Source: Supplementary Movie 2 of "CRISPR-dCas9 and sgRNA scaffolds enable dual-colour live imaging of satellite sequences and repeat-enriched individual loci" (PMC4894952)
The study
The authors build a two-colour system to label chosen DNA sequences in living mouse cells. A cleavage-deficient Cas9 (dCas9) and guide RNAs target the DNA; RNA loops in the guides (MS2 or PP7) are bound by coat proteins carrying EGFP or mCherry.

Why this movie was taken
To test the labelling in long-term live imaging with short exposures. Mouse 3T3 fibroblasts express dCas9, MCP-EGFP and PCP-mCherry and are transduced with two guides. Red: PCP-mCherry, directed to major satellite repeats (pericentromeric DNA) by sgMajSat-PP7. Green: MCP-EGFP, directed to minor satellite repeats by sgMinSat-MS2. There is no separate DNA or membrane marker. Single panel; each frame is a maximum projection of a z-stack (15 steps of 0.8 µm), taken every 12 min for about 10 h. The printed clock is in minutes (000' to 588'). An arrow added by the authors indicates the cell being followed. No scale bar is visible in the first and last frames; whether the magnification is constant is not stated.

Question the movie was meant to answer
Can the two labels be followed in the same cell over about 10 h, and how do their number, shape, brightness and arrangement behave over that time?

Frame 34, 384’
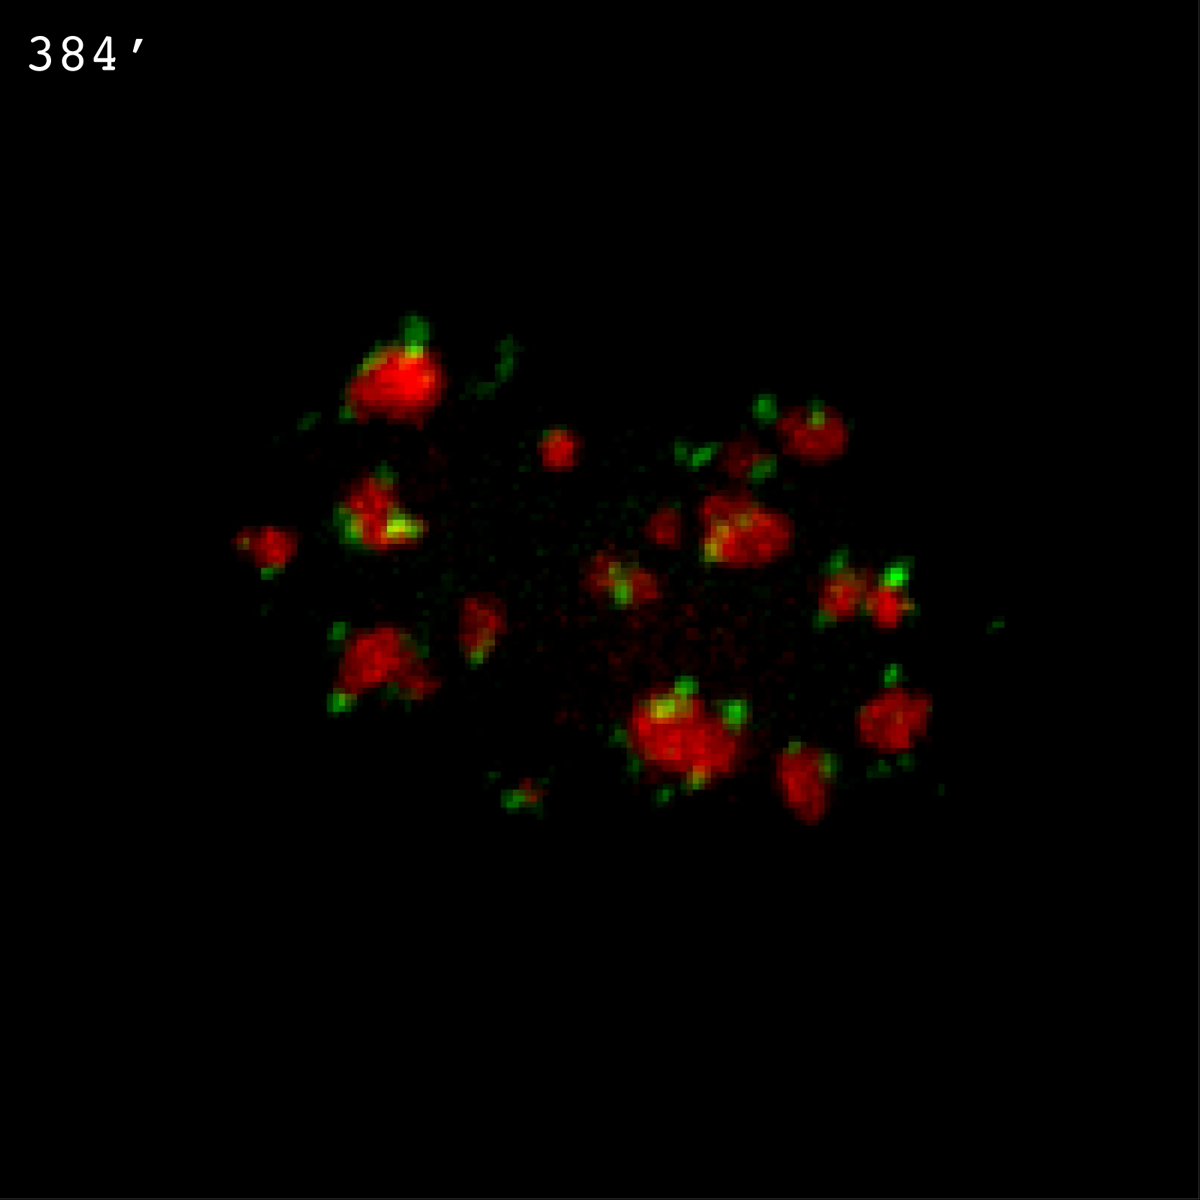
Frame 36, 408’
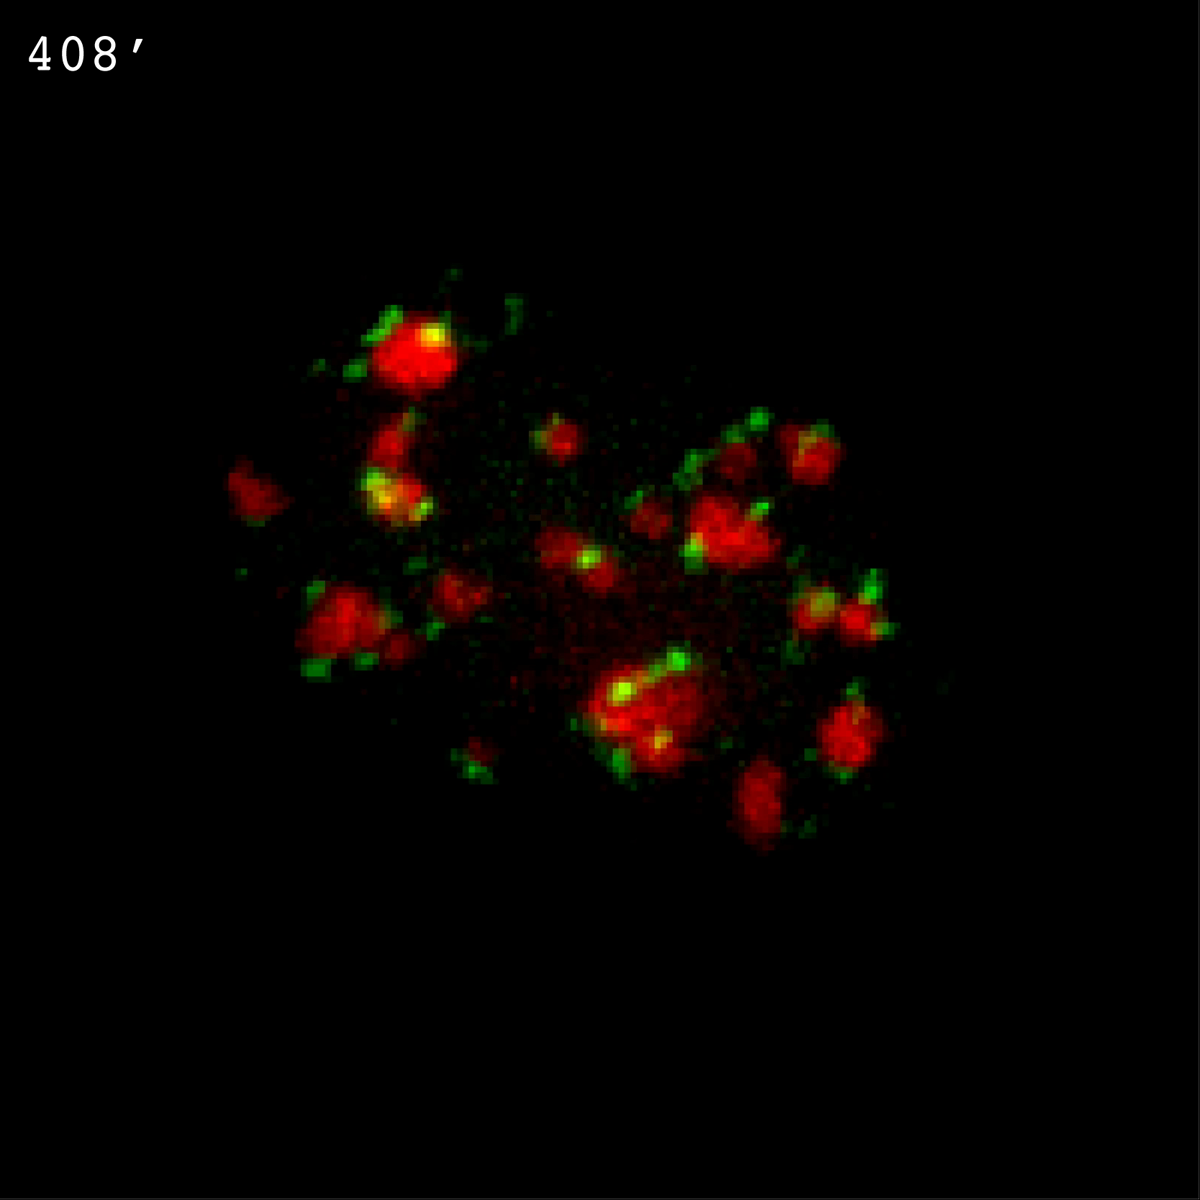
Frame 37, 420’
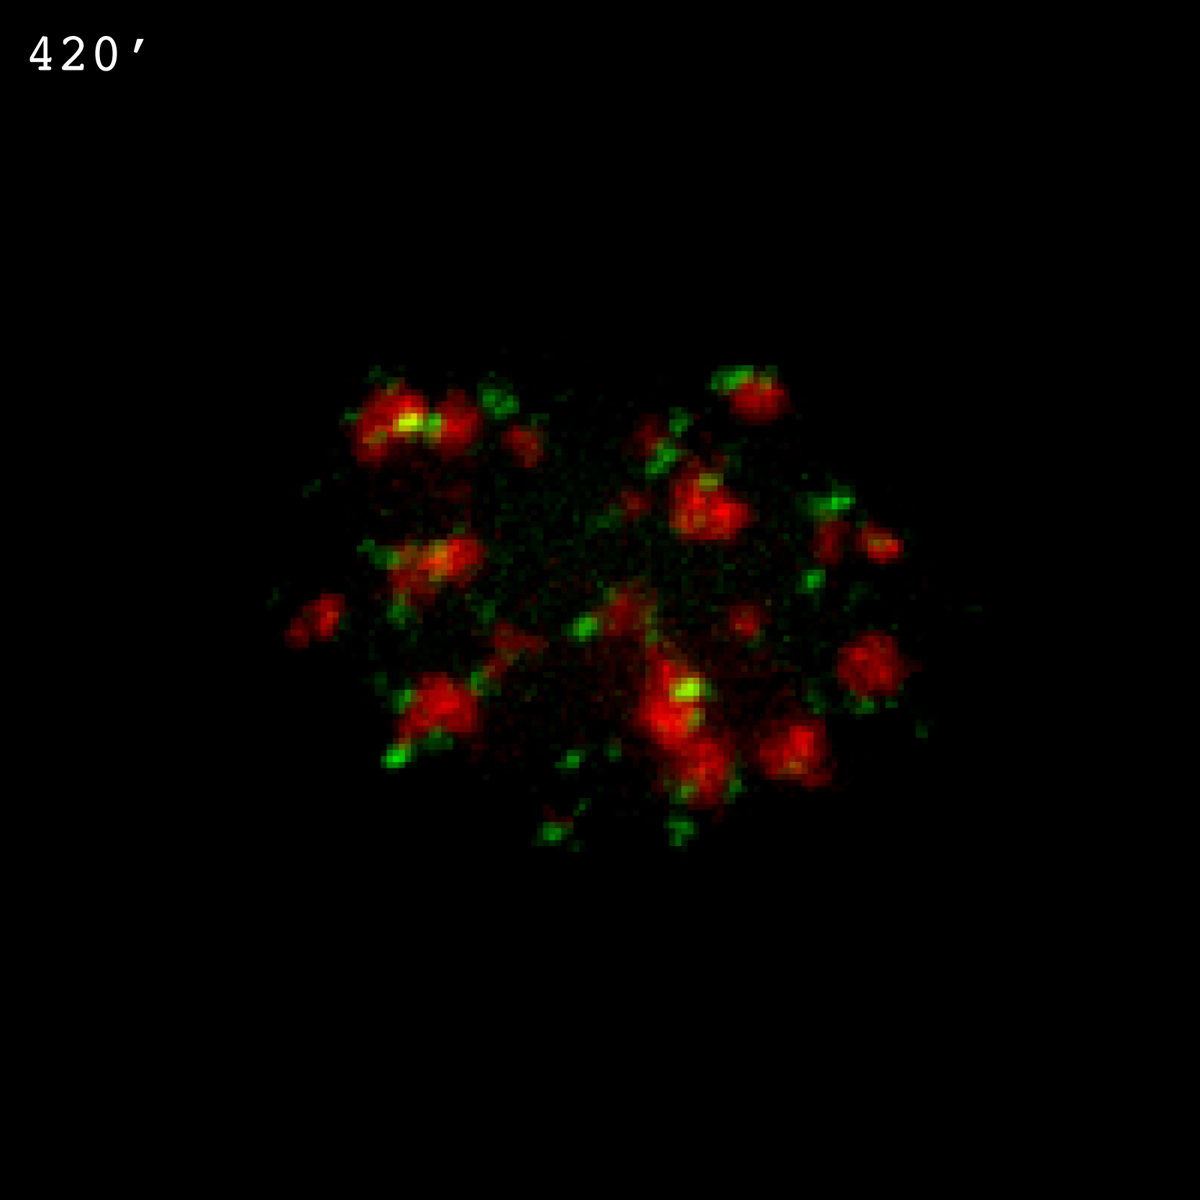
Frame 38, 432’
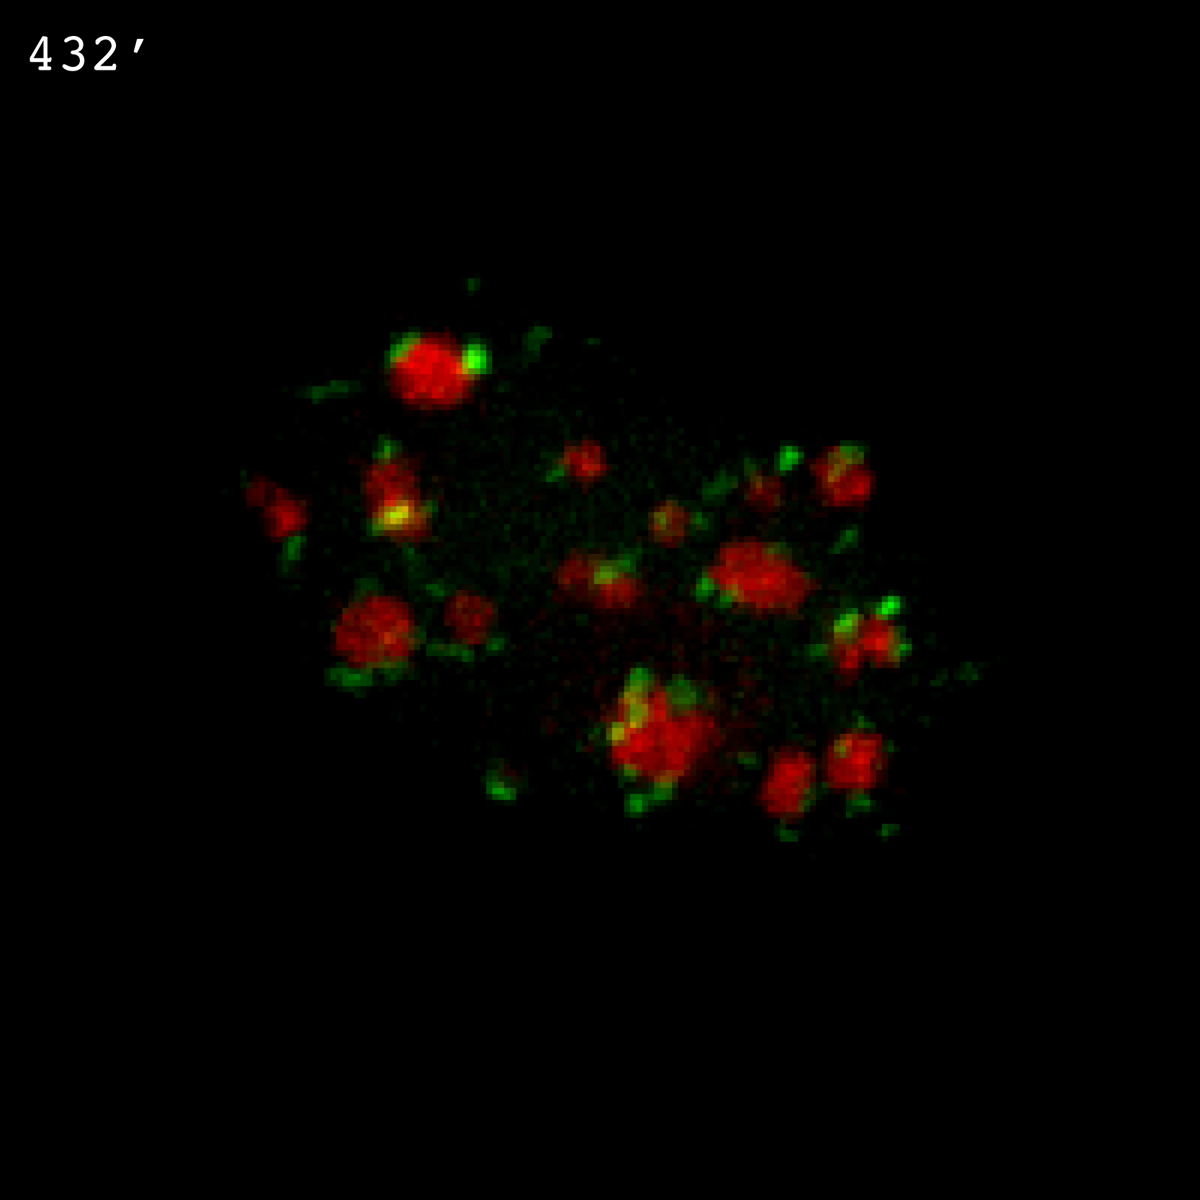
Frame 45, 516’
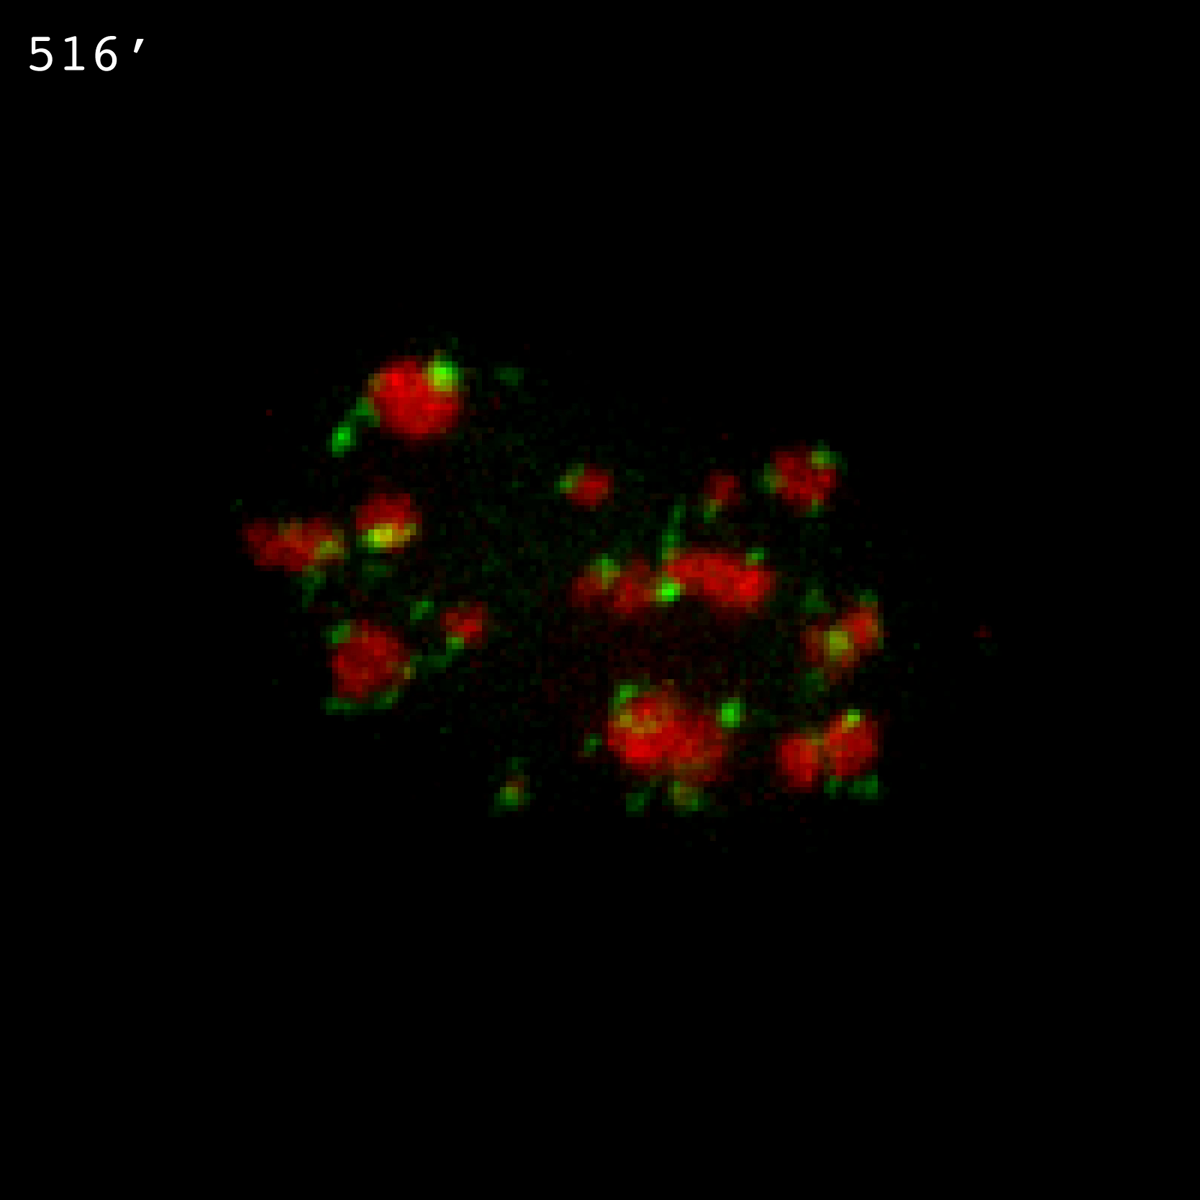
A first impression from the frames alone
Minor satellite signal forms thin threads and tails at the nuclear rim, not only compact spots. Seen: a faint, thin, sometimes curved MCP-EGFP strand lies just beyond the top chromocentre in frames 34-36, and similar faint streaks recur near there in frames 38-48. In frames 42-45 a brighter tail extends from the opposite side of the same body and is a compact spot again by frames 48-49. In frame 45 a thin line also rises from the contact between two inner bodies. The strands carry little or no PCP-mCherry. Known: minor satellite normally appears as small foci at chromocentre edges. Inference: a minor satellite array may reversibly unfold or be pulled out, perhaps because one end is held at the lamina while the chromocentre moves. My notes treated the minor satellite only as foci. Alternatives are motion during the z-stack, or several dim foci in a row in projection.

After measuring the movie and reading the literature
Centromere DNA label forms brief threads beside chromocentre
In one mouse cell a few hours after division, the centromere DNA label forms thin strands about 0.6-1.4 micrometres long beside one chromocentre; most can be explained as two or three neighbouring spots lying in a row or merging, so unfolding of a single repeat array is not shown.

The tests that would decide this question cannot be run here: there are no single z-planes, no lamina or kinetochore marker, and no cell without dCas9. What can be said rests on one cell and two strands beside one chromocentre.

Minor satellite, the repeat under the mouse centromere, is expected as small dots on the edge of major-satellite chromocentres, and the paper shows it so in fibroblasts and ES cells. The first reader saw threads, and they are there. In frame 34 a curved green ridge about 1.4 um long lies beside the rounded chromocentre, well above local background and with no red. Short streaks recur until the end. Smear by motion is unlikely, since the neighbouring green focus is nearly round in the same frames. Frame 37, stamped 420', repeats frame 27, stamped 300', and must be left out.

The left tail does not behave like an array that unfolds and refolds. Before it is a tail it is a detached streak, with no signal between it and the chromocentre in frame 41. In frames 42-44 a faint bridge separates distinct peaks, and by 46-47 there is one spot, at least as bright as the parts before. I read this as a separate locus that moves in and merges. The frame-45 inner line has discrete spots in its place one frame before and after.

The right strand is the better case for unfolding, and it is weak. Its starting focus at frame 28 already fits as two spots, and the frame-34 strand fits as three round spots better than as one straight rod; a curved fibre was not fitted. Only the frame-35 rod favours one object, and only under the wider of two assumed spot sizes. The signal then fades about five-fold relative to its neighbour and does not become bright and compact again. Separation of loci, loss of label and true extension all remain possible.

The rim and the late time are not special: red-poor elongated objects are as common in frames 22-33 and occur elsewhere. The later part is noisier and the images were deconvolved, which favours elongated shapes.

The paper does not mention threads in the passages read, and its figure stops at 144'. Satellite unfolding is known from irradiated and aged oocytes and stretched minor satellite from spread meiotic nuclei. New here is only a short, changing strand in one living fibroblast. Raw z-slices of frames 28-36 and 41-45 would settle it.

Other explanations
(1) One minor-satellite array truly extended, one end perhaps held. For: elongates, moves off and dims; no red; frame-35 rod under one of two assumed spot widths. Against: start already two spots, no return to a compact bright spot, left tail detached before joining. About 0.15.
(2) Motion during the z-stack. For: planes taken in turn. Against: neighbouring focus round; streaks recur over many frames. About 0.03.
(3) Noise, deconvolution or compression as the whole cause. For: 3D deconvolution was used; red-poor objects in the later part have median aspect ratio 1.55-1.6 against 1.26 in the mother, already in frames 17-21 and in a neighbour cell. Against: ridge far above background at persistent positions. About 0.1; likely contributes to elongation.
(4) Label loss, or dCas9 loading loosening the array: could explain the dimming, not testable.
(5) Chromatin in a bleb or outside the nucleus: the strands sit at the edge of the faint nuclear haze, no membrane marker; low, not excluded.

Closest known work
Nearest opened: PMC10716162 (keyword passages): unfolding of major satellite fibres in irradiated or aged mouse oocytes, with mention of senescence-associated distension of satellites in human and mouse cells. Same: satellite DNA can unfold at a scale microscopy sees. Different: major satellite, stressed or aged oocytes; minor satellite there is described as single signals per bivalent.
PMC8699862 (opened): minor and major satellite as stretched lines in intensively spread meiotic nuclei; made by spreading, fixed.
PMC5957525 (opened): HMGA1 and major satellite threads in early mitotic mouse chromosomes.
PMC13582872 (opened): centromeres near gamma-tubulin strings in interphase; no minor satellite threads in the passages read.
PMC10480159 (abstract only). PMC2172221 could not be opened.
What is left as new: only that short minor-satellite strands appear and change within hours in one living fibroblast. Ten searches of open papers found no such report; older cytology is not covered.

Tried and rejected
Global motion smear: rejected (neighbour round). Noise only: rejected for the frame-34 strand and frame-42 tail. Frame 37 as an intermediate step: repeats frame 27. Late-only or rim-only phenomenon: rejected. Mother 2.2% (2 objects, 8 frames) against 13-14% elongated as a cell-cycle effect: not accepted, since noise and display differ across the zoom cut. Reversible unfolding of the left tail: not supported. My own earlier reading of the right strand as one compact focus that lengthens: weakened, because frame 28 already fits as two spots. Spot fits depend on an assumed width (1.0 or 1.4 px), ignore correlated noise, and adding spots keeps improving the fit at 1.0 px.

